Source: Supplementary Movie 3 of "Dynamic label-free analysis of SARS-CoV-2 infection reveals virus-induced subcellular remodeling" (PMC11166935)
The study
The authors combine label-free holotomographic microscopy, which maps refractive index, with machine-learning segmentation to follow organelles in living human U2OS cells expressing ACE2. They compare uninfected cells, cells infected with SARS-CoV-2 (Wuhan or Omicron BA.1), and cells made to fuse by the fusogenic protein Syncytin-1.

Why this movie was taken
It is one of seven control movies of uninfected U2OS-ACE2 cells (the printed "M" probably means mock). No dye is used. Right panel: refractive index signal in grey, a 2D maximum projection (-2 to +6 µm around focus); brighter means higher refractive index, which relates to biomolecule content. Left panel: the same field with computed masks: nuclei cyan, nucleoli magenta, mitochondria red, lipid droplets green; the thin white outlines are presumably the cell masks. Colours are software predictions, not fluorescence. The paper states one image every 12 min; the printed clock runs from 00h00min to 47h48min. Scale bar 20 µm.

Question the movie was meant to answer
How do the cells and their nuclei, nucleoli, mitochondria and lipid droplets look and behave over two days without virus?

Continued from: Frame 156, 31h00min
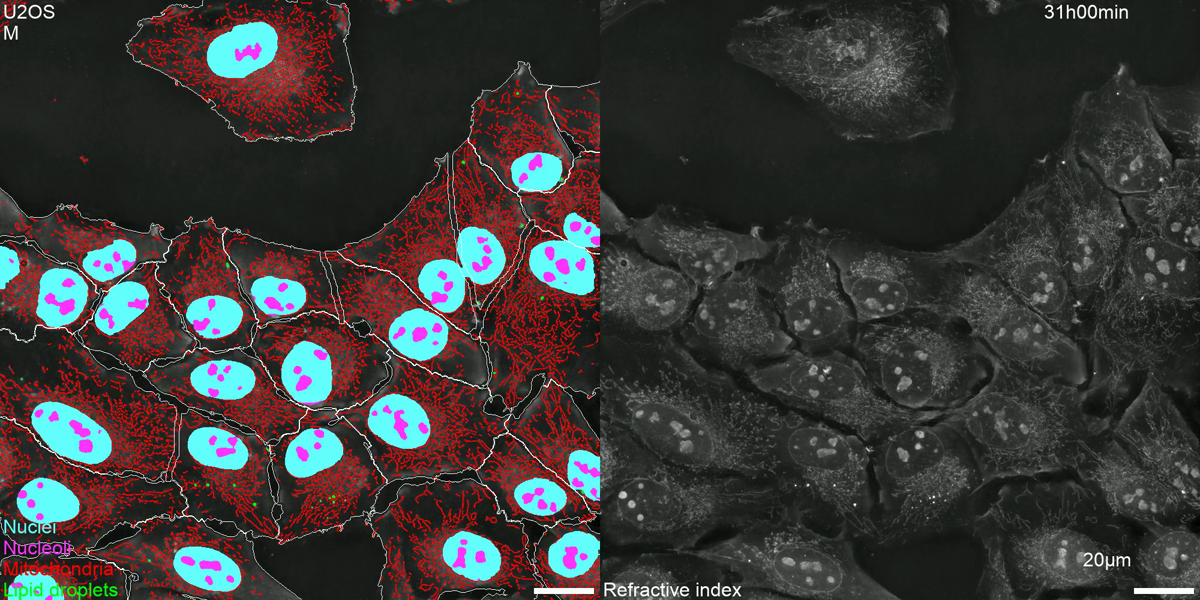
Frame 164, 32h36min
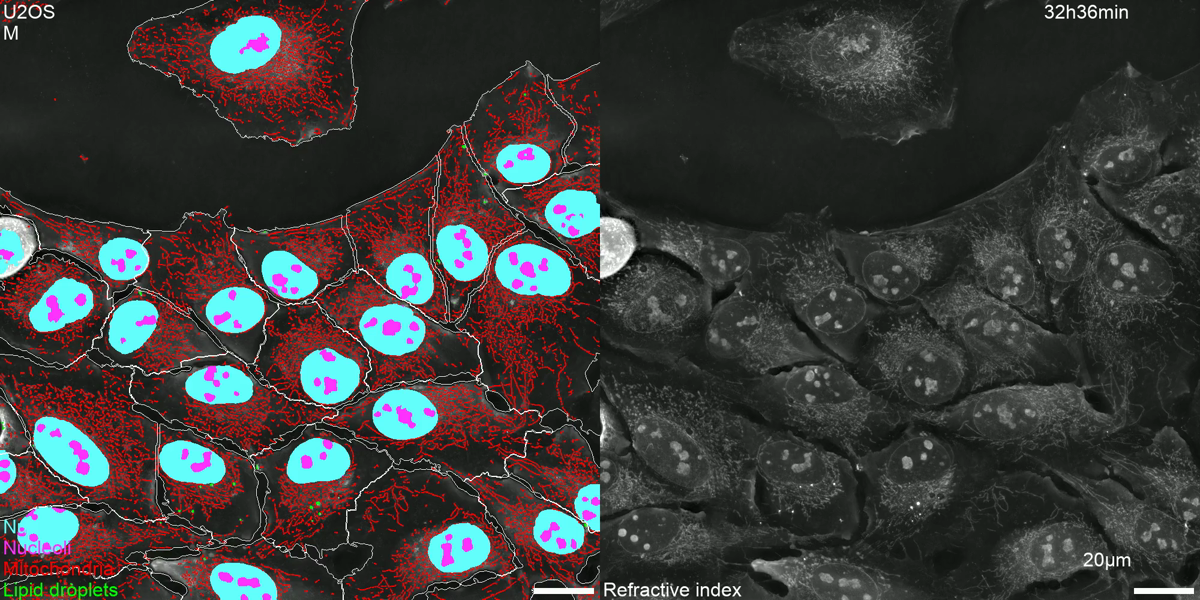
The sheet is mostly in interphase and now rearranges by cells crawling between one another. In the close-up, the central cell elongates and pushes its mitochondria-rich front about 15 µm forward while its nucleus scarcely moves; the neighbour ahead withdraws its pointed protrusion by 31h48. Probably actin-driven protrusion meets local retraction, with mitochondria following microtubules into the lengthening side. The gap at the lower border is still open at 32h24 but reduced to narrow clefts by 32h36, as the cells around it spread and one moves its nucleus toward it.

Nuclei that touched at 31h00, in the pair near the open front and the trio near the opposite border, have moved apart with their nucleoli intact. This supports crowding rather than fusion.

A dense, rounded cell about 20 µm tall, cut off by the border, appears between 32h24 and 32h36. It is probably entering mitosis, though it may have moved in from outside, and the nucleus predicted inside it is doubtful. The isolated cell remains undivided.

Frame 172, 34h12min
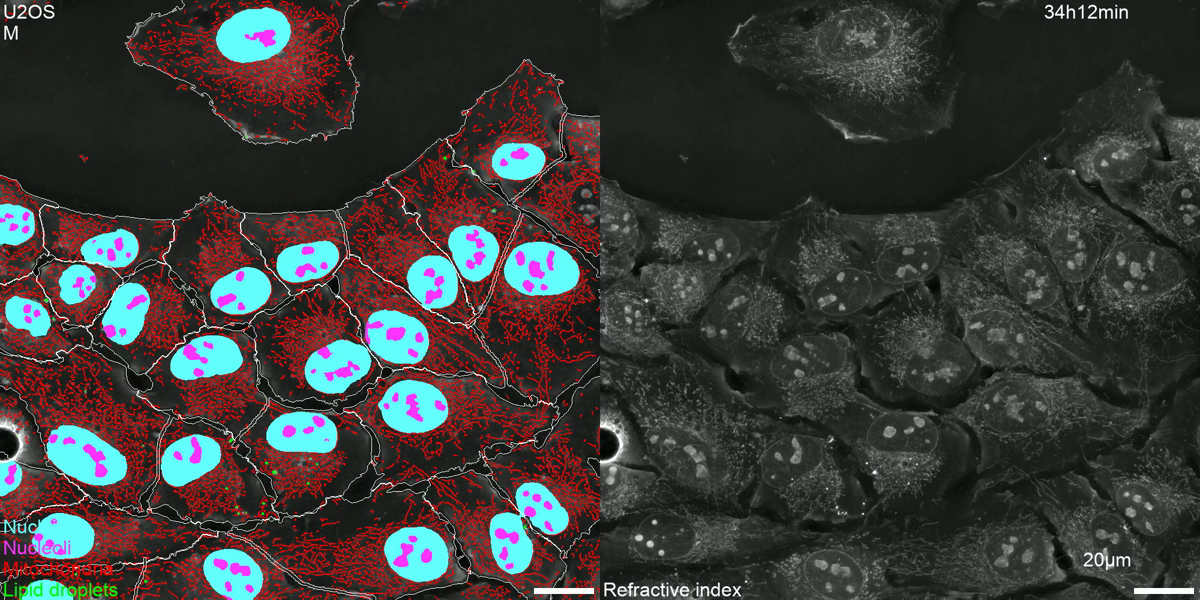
A spread interphase cell just below the dense border cell goes through a complete mitosis, clear enough to show its probable chromosomes. At 32h48 it is still flat, with a nucleus about 20 µm long whose chromatin has become thread-like, as in prophase; it rounds by 33h00 and at 33h12 has a high-index bar across its middle. The bar, predicted as nucleolus, is probably the metaphase plate: by 33h24 two joined daughters lie on either side of its former plane, each with its own bright bar. They flatten by 33h36, before any nucleus is recognised, and have small nuclei with nucleoli by 34h00. Prophase to visible nuclei thus takes little over an hour.

The border cell had indeed entered mitosis: it is still dense at 32h48, and at 33h00 a second dense body, probably its sister, lies against it at the border. The daughter in view dims and flattens, with a small nucleus and nucleoli by 33h24. The roughly 15–20 µm gap opened beside the daughters closes almost completely by 34h00 as they respread. Nuclei near the front touch briefly, then separate without fusing. The isolated cell remains undivided.

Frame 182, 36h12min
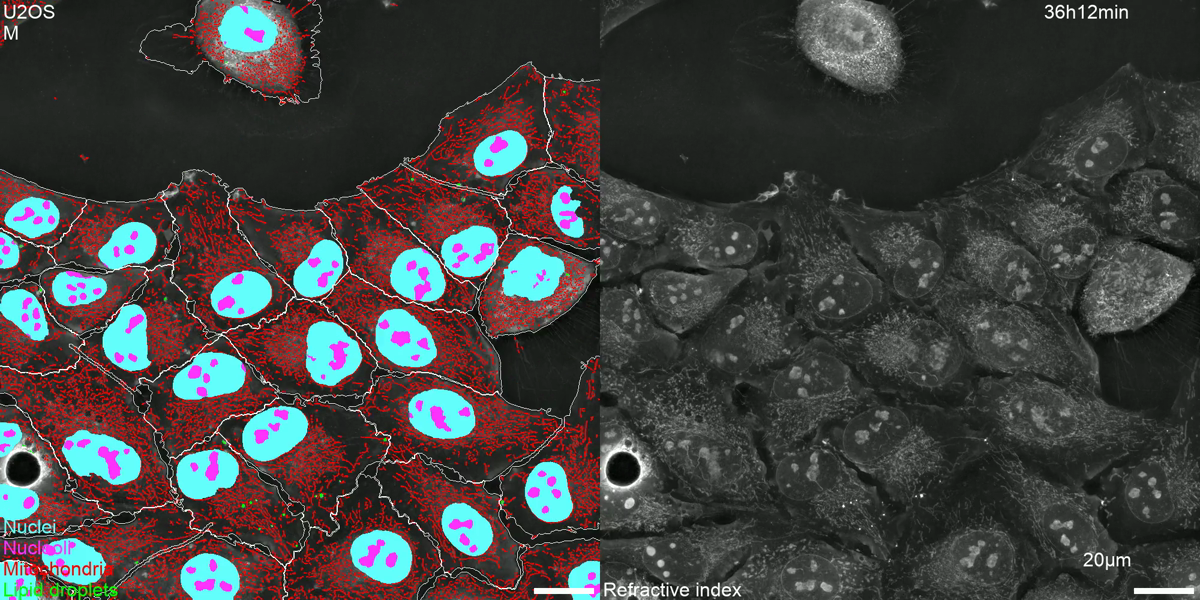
The isolated cell, undivided for a day and a half, now enters mitosis, together with a large cell near the border of the colony. Both are still spread at 36h00 and drawn into dense bodies by 36h12, so retraction takes at most 12 min; the isolated cell shrinks from about 75 to 35 µm across, leaving fine retraction fibres that probably retain adhesion sites for respreading. Its nuclear outline can still be made out around a blurred inner mass, so it is probably rounding at about the time of nuclear envelope breakdown. The border cell's several compact nucleoli have given way to scattered, thread-like material, consistent with nucleolar disassembly and chromosome condensation. Neither has divided yet, but the isolated cell was probably cycling slowly rather than arrested.

The border cell's retraction exposes a gap about 30 µm wide, with fibres crossing the bare substrate, and the neighbours have not filled it. Elsewhere, two central cells' nuclei overlap around 34h48–35h12, then separate with their border restored, again supporting crowding rather than fusion.

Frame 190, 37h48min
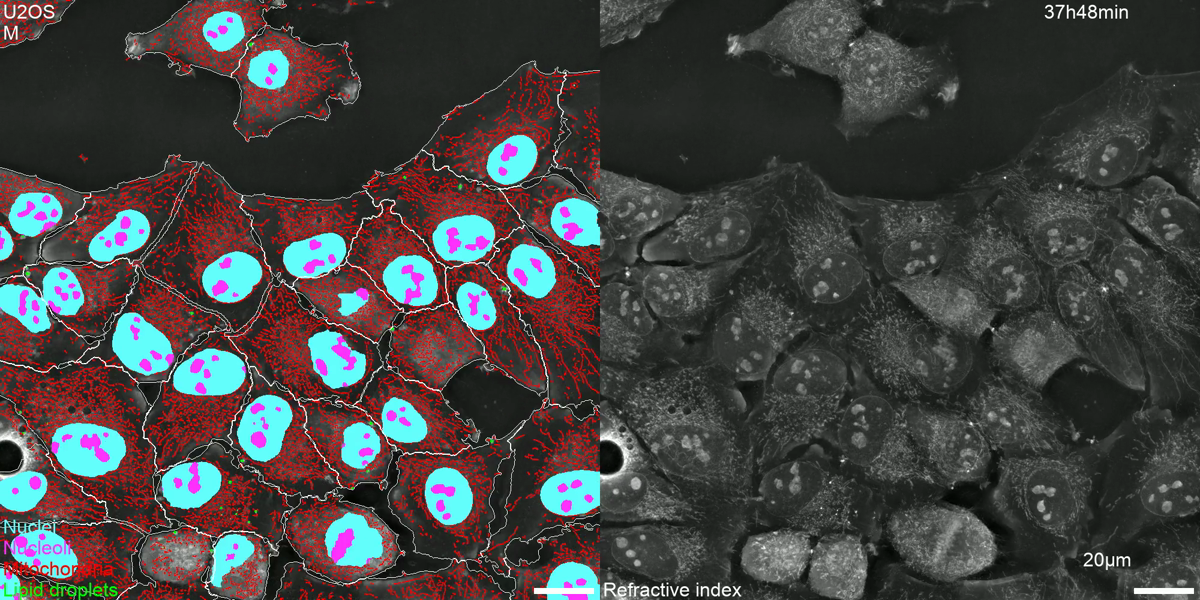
A wave of mitosis crosses the field. The isolated cell divides at last: by 36h24 it is round with a high-index bar across its middle, probably the metaphase plate; at 36h36 it is dumbbell-shaped with a bar in each half, as in late anaphase with furrowing. Two joined daughters follow by 36h48, flatten by 37h00, and have small nuclei with nucleoli by 37h24. Its nuclear envelope therefore broke down at or just after 36h12.

In the colony, the large border cell divides at the same pace: by 36h36 it is two dense daughters, each with a bright bar, joined by a thin bridge, and by 37h00 both are flat with nuclei. Two neighbours follow in turn. The first rounds by 36h24 and is two cells by 36h48; the second, still spread at 37h00, is drawn in at 37h12 and split by 37h36, each daughter with a bright bar, probably segregated chromosomes. A lower-border cell also divides by 37h36, and its neighbour reaches apparent metaphase at 37h48.

Respreading encloses the gap without sealing it. Early daughters stay tethered by narrow bridges, and no fusion is visible.

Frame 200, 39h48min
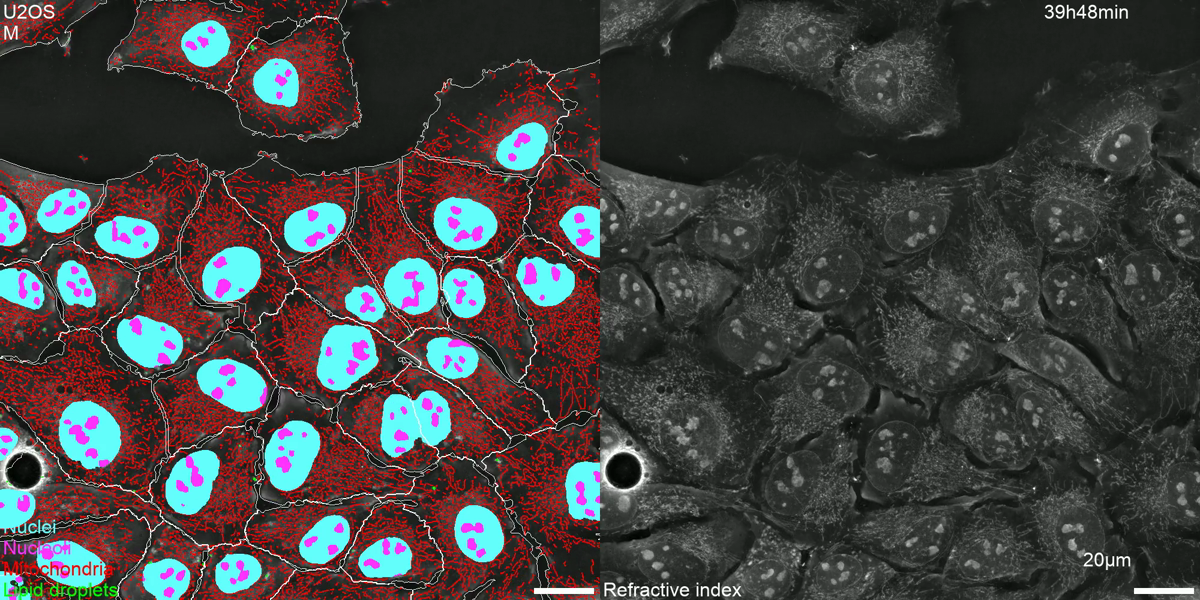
The mitotic wave ends, and its daughters return to interphase and help seal the sheet. The apparent metaphase cell divides as predicted: by 38h12 two daughters lie flattened without recognised nuclei, and by 38h24 both have small nuclei with nucleolar material. Metaphase to visible nuclei therefore takes at most about 36 min, consistent with rapid envelope reassembly and renewed rRNA synthesis. The other recent daughters also regain nuclei by 38h12. The isolated sisters pull in at 38h48, then respread while still attached; their nuclei widen from about 14 to 16 µm, probably through G1 nuclear import.

The roughly 30 µm gap shrinks to a small opening by 38h24 and closes by 38h48, as a newborn and its neighbours spread into it. The open front's smooth, concave edge becomes ruffled and advances about 10 µm, favouring protrusion over contraction here.

Two neighbouring nuclei stay pressed together or overlapping from 38h12, but a border is still predicted between them, so crowding remains likelier than fusion.

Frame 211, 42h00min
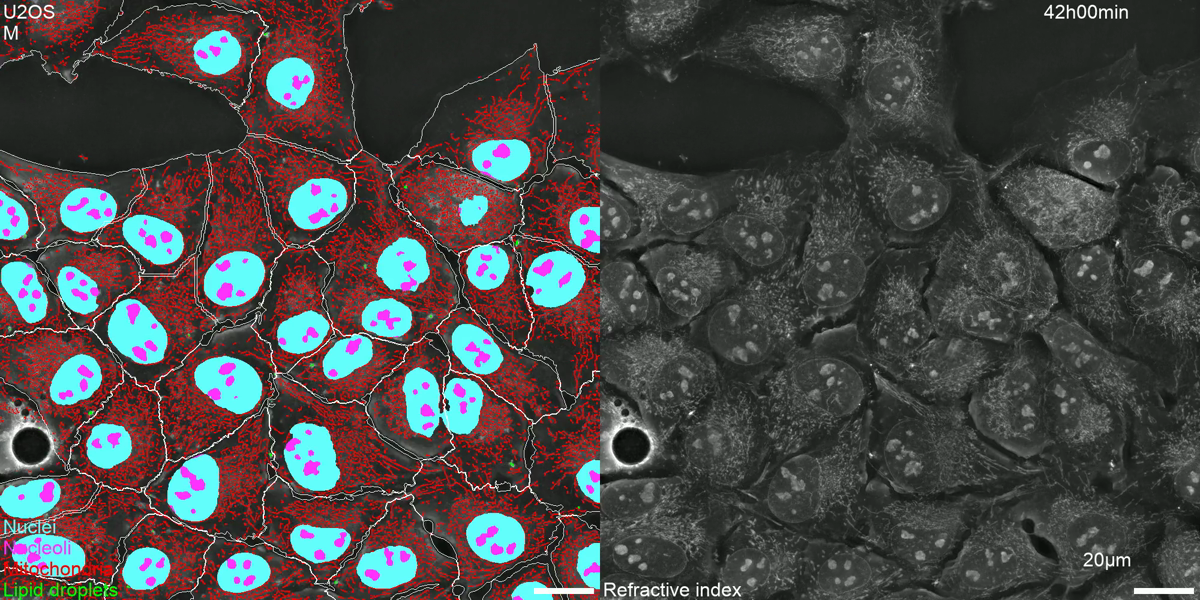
Two more divisions finish and a third cell enters mitosis, so the end of the wave I described was only a lull. The cell beside the round debris is dense at 40h12, its nucleoli no longer recognised; a plate-like bar crosses it at 40h24, and by 40h36 it is two daughters with bright bars, probably segregated chromosomes misread as nucleoli. A central cell, spread at 40h36, rounds by 40h48 and splits by 41h12. Its daughters have flattened by 41h36. In two of the four new daughters a predicted nucleus precedes recognised nucleoli by 12–24 min, whereas in the other two both return in the same image, so the order of envelope and nucleolar rebuilding is barely resolved here; nucleoli are clear in all by 42h00. Near the front, a cell spread at 41h36 is dense by 42h00 without nucleoli, probably in early mitosis.

One formerly isolated sister and the colony's front extend toward each other, touch by 40h48 and share a border nearly 40 µm long by 42h00, still unfused. The persistently pressed nuclei now show a narrow gap along their border, further supporting crowding.

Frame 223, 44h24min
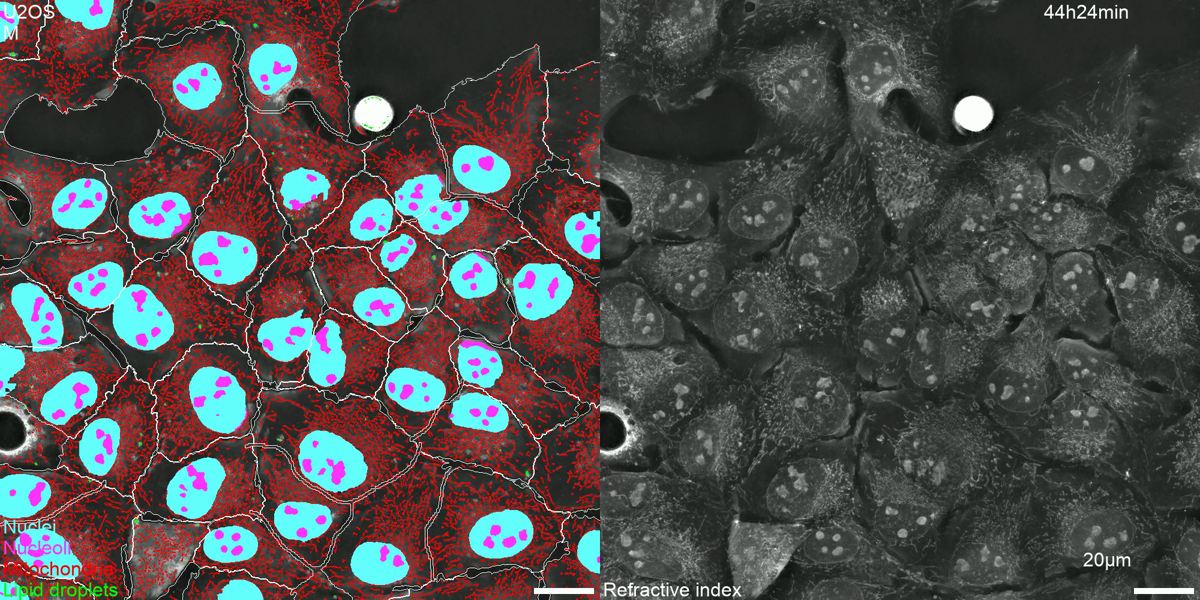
Two neighbours beside the open front divide in succession, and another cell probably enters mitosis. The cell I took for early mitosis shows a plate-like band at 42h12 and is two dense daughters by 42h24. They have flattened by 42h48, when one has a small nucleus already holding small nucleoli; its sister's follow by 43h00, and the nucleolar area grows in both by 43h12 as ribosome production presumably resumes. Its neighbour, spread at 42h24, is dense with a band at 42h36, round at 42h48 and two flat cells without predicted nuclei by 43h00; nuclei and small nucleoli return by 43h36. At the lower border, a cell with a nucleus at 44h00 is dense without one at 44h24, suggesting mitotic rounding.

The first pair's nuclear masks merge by 44h24. Overlap is likeliest, but regressed cytokinesis cannot be excluded. The long-pressed older nuclei instead separate, their centres moving from about 14 to 22 µm apart, supporting crowding.

Spreading cells reduce the large gap to an enclosed opening about 50 µm wide. A very dense, 12 µm sphere, possibly a detached dead cell, settles at the front by 43h24; its "lipid droplets" are probably misread edges.

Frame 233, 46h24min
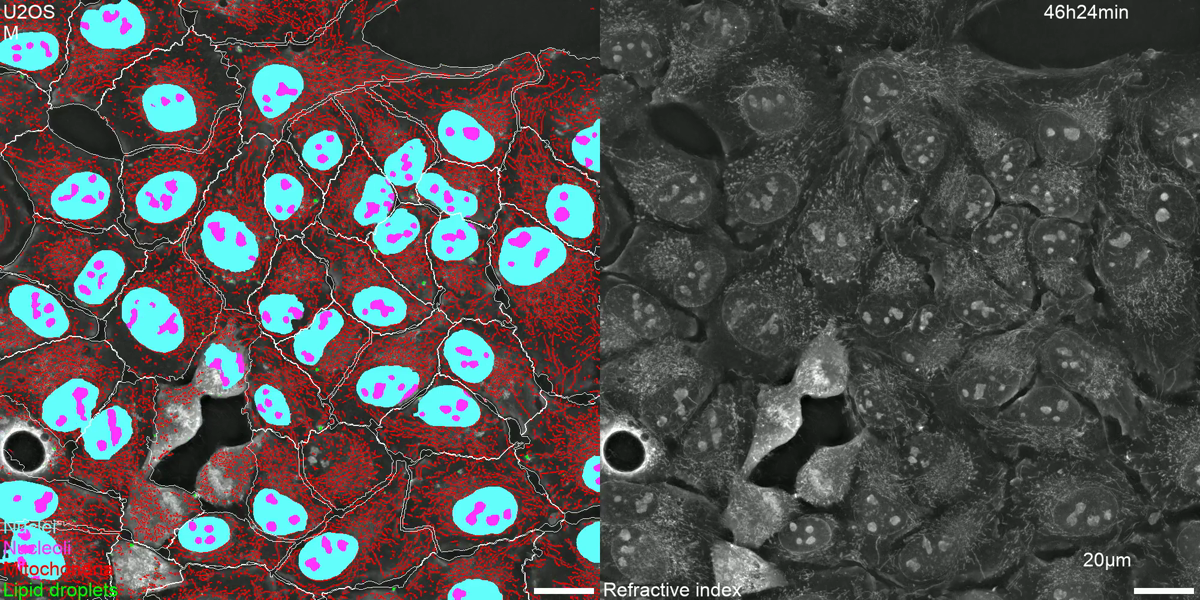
Mitosis surges again while the sheet closes over its open front. A cell behind the front is round at 44h48, two daughters with bright bars (probably segregated chromosomes) at 45h00, and two cells with small nuclei and nucleoli by 45h24. A large central cell draws in with a smaller, irregular nucleus at 45h24, is two dense daughters at 45h36, and by 45h48 is two flat cells without predicted nuclei. Their nuclei are recognised intermittently by 46h24, and nucleoli are visible even where the mask misses one. Beside them, two neighbours retract and become dense at 46h00, and each is two daughters by 46h24; their rounding tears open a gap about 40 µm long.

The lower-border cell stays dense for two hours without visibly dividing, which weakens my call of mitotic rounding; delayed mitosis or retraction is possible. The dense sphere leaves the front by 45h12, so it was not firmly attached.

The merged nuclei separate by 45h48, so overlap, not regressed cytokinesis, explains them. The front advances about 20 µm and the enclosed opening halves to about 25 µm, as spreading cells keep their borders.

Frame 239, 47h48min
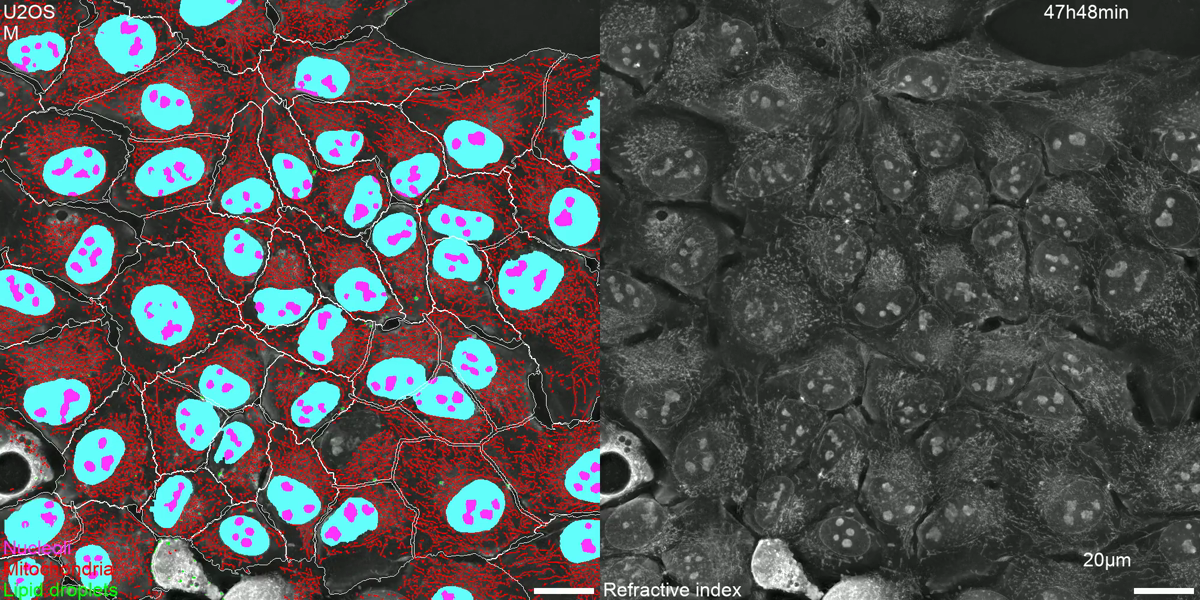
The movie ends with the sheet still proliferating, its newest cells resuming interphase. The four dense daughters flatten by 46h36, before nuclei are recognised; small nuclei that already hold small nucleoli follow by 46h48, and the nucleoli enlarge by 47h00, so nuclei and nucleoli return together within the sampling interval. Their spreading seals the torn gap by 46h48, and the older enclosed opening also closes. A central neighbour draws in at 46h36, shows a probable metaphase plate at 46h48 and splits across it by 47h00; both daughters have nuclei and nucleoli by 47h24. At the lower border, another cell probably divides: its nuclear mask is bar-like at 47h00, and by 47h12 two dense bodies flank a new opening.

Beside it, the long-dense lower-border cell rounds to about 15 µm but never visibly divides after more than three hours, making arrested mitosis or death more likely than routine rounding. A cell beside the round debris also becomes dense and vacuolated, possibly from stress or engulfment.

The crowded central nuclei separate, and borders persist between touching newborns. Over two uninfected days, then, nucleoli cycle with mitosis, mitochondria remain widespread, droplets stay generally sparse, and no syncytium is evident.

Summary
Uninfected U2OS-ACE2 cells crawl, divide and spread until they nearly fill the field. About 10 predicted nuclei at 00h become about 45 by 47h48, by division plus some cells probably moving in. Divisions are seen from about 04h30, clustering around 24–28h, 36–38h and 40–47h. Each mitotic cell draws in, becomes dense and loses recognisable nucleoli, often within one or two frames. Probable metaphase plates are common, for example at 17h36, 24h00, 29h12, 33h12, 36h24 and 46h48, and separated chromosome bands follow within about 12 min (17h48, 29h24, 33h24). Daughters usually flatten first, then regain predicted nuclei and nucleoli, usually within an hour. Their nuclei enlarge and their mitochondria lengthen as interphase resumes.

Rounding tears open gaps in the sheet, which neighbours and newborns close by spreading, as at 26h36–29h12 and 46h00–46h48. The front's edge is smooth and concave at 31h00 but ruffled by 39h48, suggesting that actomyosin tension and actin-driven protrusion both shape it. The isolated cell divides only at 36h36–36h48, and one daughter's contact with the colony starts by 40h48. By 47h48 only a small open area remains.

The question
The movie answers the question clearly for overall behaviour, but only partly for organelle detail. Without virus, interphase cells keep separate outlines and usually one oval nucleus with several compact nucleoli (00h00, 31h00, 47h48). Nucleoli disappear and return with mitosis (33h12–34h00, 42h12–43h12). Mitochondria spread widely, long threads being clearest in sparse cells at 00h00, and droplets stay few apart from occasional richer cells (06h, 31h00). No syncytium is evident: merged nuclear masks later separated (28h36–29h24, 44h24–45h48). The masks are unreliable in dense mitotic cells, projection hides overlap and thin mitochondria, and one field cannot give the population's range or reveal organelle function.

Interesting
First, the isolated cell waits about 36 h while colony cells divide repeatedly. Its nucleus lengthens from about 20 to 25 µm by 31h00, consistent with slow cycling rather than arrest. Isolation, prior damage or chance could explain this; with one cell, confidence is low. FUCCI reporters in cells plated at different densities would test it.

Second, nuclei and nucleoli reappear almost together. In most daughters the first predicted nucleus already holds small nucleoli, which enlarge over the next 12–24 min (18h12, 20h36, 27h36, 37h12, 42h48, 46h48); only a few nuclei, around 40h48 and 41h24–41h36, are recognised first. Nucleolar rebuilding thus begins within about one sampling interval of nuclear recovery, and its order relative to envelope closure is not resolved. My confidence in the near-coincidence is moderate. Labelled lamin and fibrillarin with minute-scale imaging, plus RNA polymerase I inhibition, would test it.

Third, a lower-border cell stays dense for more than three hours (44h24–47h48) without visibly dividing, while others usually split within an hour. Mitotic arrest or death is possible, and confidence in either is low. Labelled histone, cyclin B1 and a caspase reporter would distinguish them.

